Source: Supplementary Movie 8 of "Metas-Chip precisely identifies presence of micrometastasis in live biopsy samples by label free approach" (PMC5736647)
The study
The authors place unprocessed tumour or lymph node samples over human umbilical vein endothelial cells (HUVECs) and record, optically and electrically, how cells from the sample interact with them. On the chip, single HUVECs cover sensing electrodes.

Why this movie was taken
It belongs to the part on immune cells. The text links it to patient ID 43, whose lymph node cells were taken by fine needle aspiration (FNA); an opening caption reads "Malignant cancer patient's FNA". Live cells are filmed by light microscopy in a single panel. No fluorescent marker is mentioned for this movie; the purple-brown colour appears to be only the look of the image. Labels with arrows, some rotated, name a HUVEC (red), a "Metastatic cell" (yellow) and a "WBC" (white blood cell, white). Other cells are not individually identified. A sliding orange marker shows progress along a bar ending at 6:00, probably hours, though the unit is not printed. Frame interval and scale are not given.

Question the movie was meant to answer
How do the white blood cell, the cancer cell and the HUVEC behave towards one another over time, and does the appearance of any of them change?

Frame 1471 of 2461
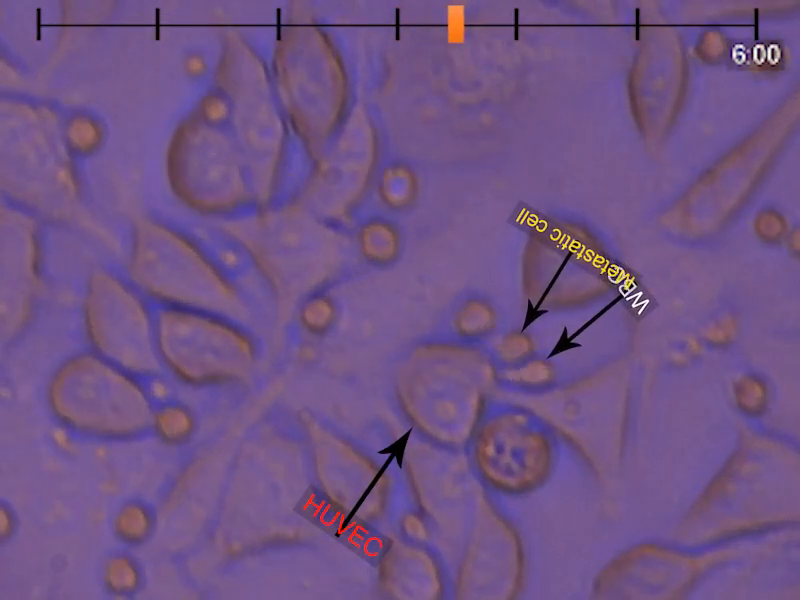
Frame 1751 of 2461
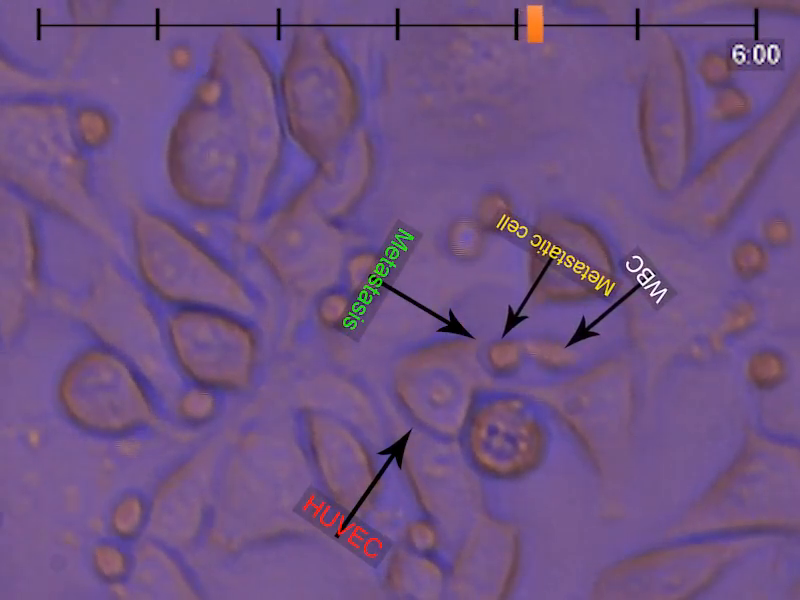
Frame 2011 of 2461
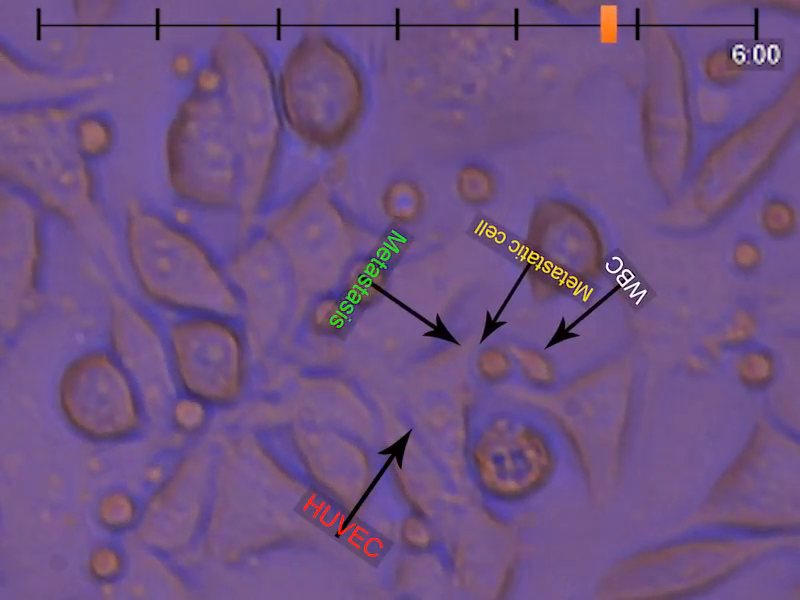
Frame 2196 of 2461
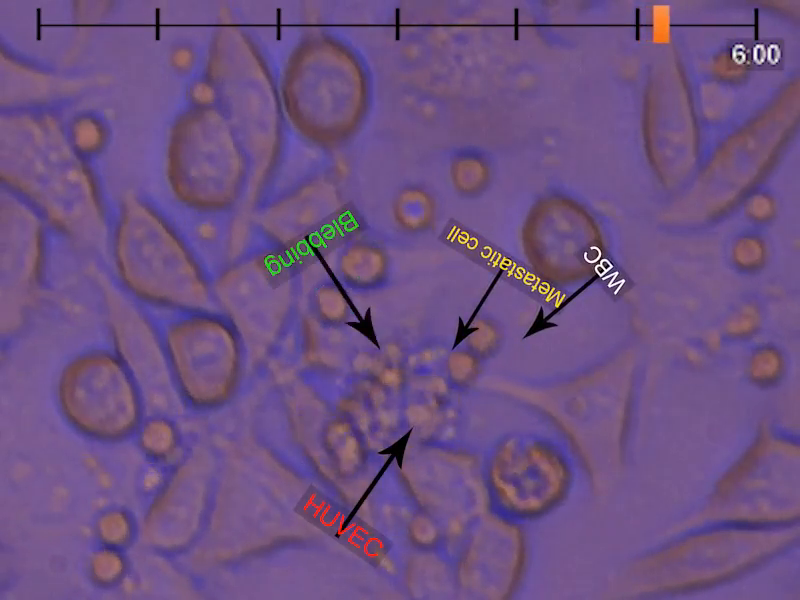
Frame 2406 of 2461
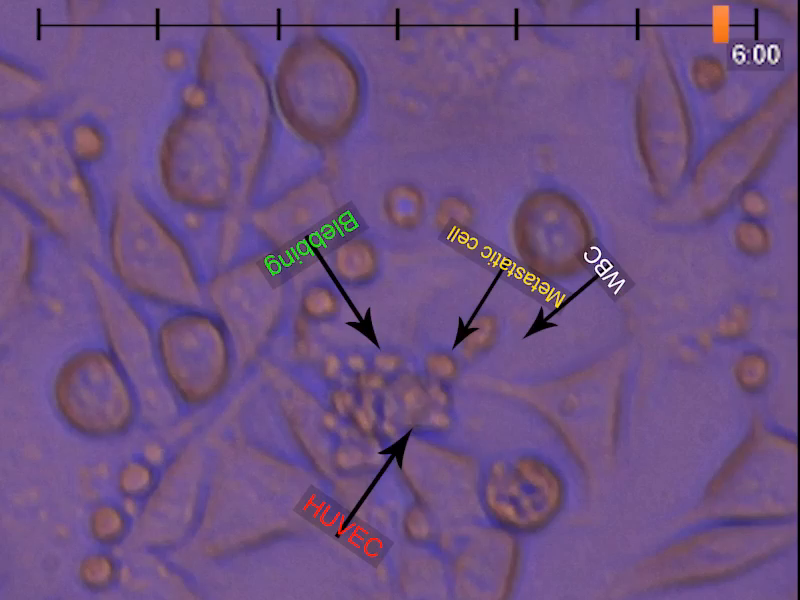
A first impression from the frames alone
The bleb heap covers both the HUVEC and the flat sheet beside it, so two joined cells may die together. Seen: before blebbing the HUVEC's nucleus and the thin sheet beside it have no clear border between them. At frame 2196 blebs cover both areas, with a separate dense lump at the edge of the sheet far from the labelled tumour cell. By the late frames there is one smooth, nucleus-like body at the HUVEC position and a cluster of blisters where the sheet was. Known: death signals or calcium can pass between coupled cells, and fused or binucleate cells die as one unit. Inference: this could be one widely spread HUVEC, a fused cell, or two neighbours dying within minutes of each other. Early frames (26 to 69) show what looks like a distinct central flat cell beside the HUVEC, which favours two cells or a merger. If so, 'a single HUVEC killed by the touching cell' is too simple.

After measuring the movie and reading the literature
Blebbing spreads beyond the labelled vessel cell
When one labelled vessel-wall cell blebs, a thin sheet and long tail beside it also bleb and collapse within about two minutes, but the movie cannot show whether that sheet was a second cell or the same cell's own thin edge.

Whether one cell or two died cannot be decided from this movie. There is one event, and a second dying cell is shown in 0 of 2 HUVEC blebbing events examined closely (Movies 8 and 7). The deciding test, membrane and nuclear dyes, is not available.

What is seen is real. Between frames 2156 and 2201 blebs cover the labelled HUVEC, a strip on its left and a thin crescent-shaped sheet beyond. Frame-to-frame change jumps in all three at 2156, with a first rise in the HUVEC at 2151; the strip had brief crossings at 2116 and 2146, so order is uncertain. A long left tail follows at 2166. Two of three control areas stay quiet and the third changes only at 2201-2206. By the movie's bar the main jumps agree to about 43 seconds. The 'dense lump' is the tail's tip being reeled in.

Parts of the first reading fail. A line remains between body and strip on the lower left to 2141, though the upper-left border fades (the ray measurement is noisy). From 2246 the movie is a held still. A flat cell with two nucleolus-like spots did lie beside the HUVEC, but its area is quiet until a label change at 2196, and its spots are lost after 2191 near the edge of the heap, so its fate is unknown.

In Movie 7, one HUVEC's death also leaves a heap plus smooth round bodies divided by clefts, while the touching neighbour survives. So a two-part heap does not prove two cells. Against the one-cell view, the Movie 8 heap is often larger, up to 1.9 times, but the ratio runs from 0.4 to 1.9 with frame and threshold and is no cell count.

My commitment: one spread HUVEC with its own lamella and tail, 0.47; two neighbours, 0.38; fused cell, 0.10; sheet only disturbed, 0.05. Cause, death type and any signal between cells are untested.

The paper reports HUVEC retraction and blebbing; Fig. 6j and reviewer FigureR 3 show the Movie 7 event, and no figure I viewed shows this one. Nothing read there describes a second cell. The nearest paper opened already shows death spreading to adjacent endothelial cells through gap junctions; another shows neighbour apoptosis within an hour in cancer cells; HUVECs retract when apoptotic. At most this is one unproved case of a known kind.

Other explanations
(1) Two neighbours die nearly together, about 0.38. For: the line between body and strip; a distinct flat nucleated cell was beside the HUVEC and its spots are lost around the event; heap larger than Movie 7's in most comparisons. Against: the flat cell's nuclear area is quiet through 2191 and smooth sheet remains above the heap; a lag of about one kept step is short beside the published bystander lag read (apoptosis signal in nearest neighbours within 1 h); the touching neighbour in Movie 7 survives (n = 1). Gap-junction signals, a common trigger and mechanical pulling are all untested.
(2) Fused or binucleate cell, about 0.10. For: the upper-left border fades after about 1901. Against: no fusion event or second nucleus seen; a lower-left line persists.
(3) Only the HUVEC body dies and disturbs a living sheet, about 0.05. Against: first blebs lie inside the strip (2156-2166) and the tail tip itself thickens and retracts. The lens-shaped neighbour does seem merely displaced, from 2191.
(4) Compression or editing: rejected for the onset (control areas quiet); accepted for everything after 2246.

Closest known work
Nearest: PMC3402439 (opened): local oxidative injury in endothelial monolayers spreads through gap junctions, with apoptosis of adjacent bystander cells. Same: neighbouring endothelial cells die after a local insult. Differs: photosensitizer injury, markers and blockers, hours. PMC4496347 (opened): injury of one cancer cell triggers apoptosis in coupled neighbours within 1 h; not endothelial, slower. PMC12528690 (opened): apoptotic adherent cells, HUVECs included, retract and bleb; the ordinary single-cell sequence. PMC5386469 and PMC7889896 (listed in a check, not opened): tumour-related endothelial permeability or necroptosis. Left as new: at most one unproved case of near-simultaneous blebbing next to a biopsy cell.

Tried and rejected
Texture SD per area as onset measure: never passes threshold in the HUVEC body despite visible blebs; replaced by frame-to-frame change. Whole-field search for other bleb deaths: top peaks appear to be labels and loose cells, so no base rate. Counting clefted bodies as cells: rejected after Movie 7. Heap area as a cell count: my first ratio of 1.1-1.5 was not robust; with other thresholds 2201 against Movie 7 frame 921 gives 1.4-1.9, and 2261 against 941 gives 0.4-1.2, with magnification unverified, so area is dropped as evidence for one cell. Ray test of the border: too noisy and hit by the arrow. Late frames: a held still. Following the flat cell's nucleoli through the event: lost after 2191.

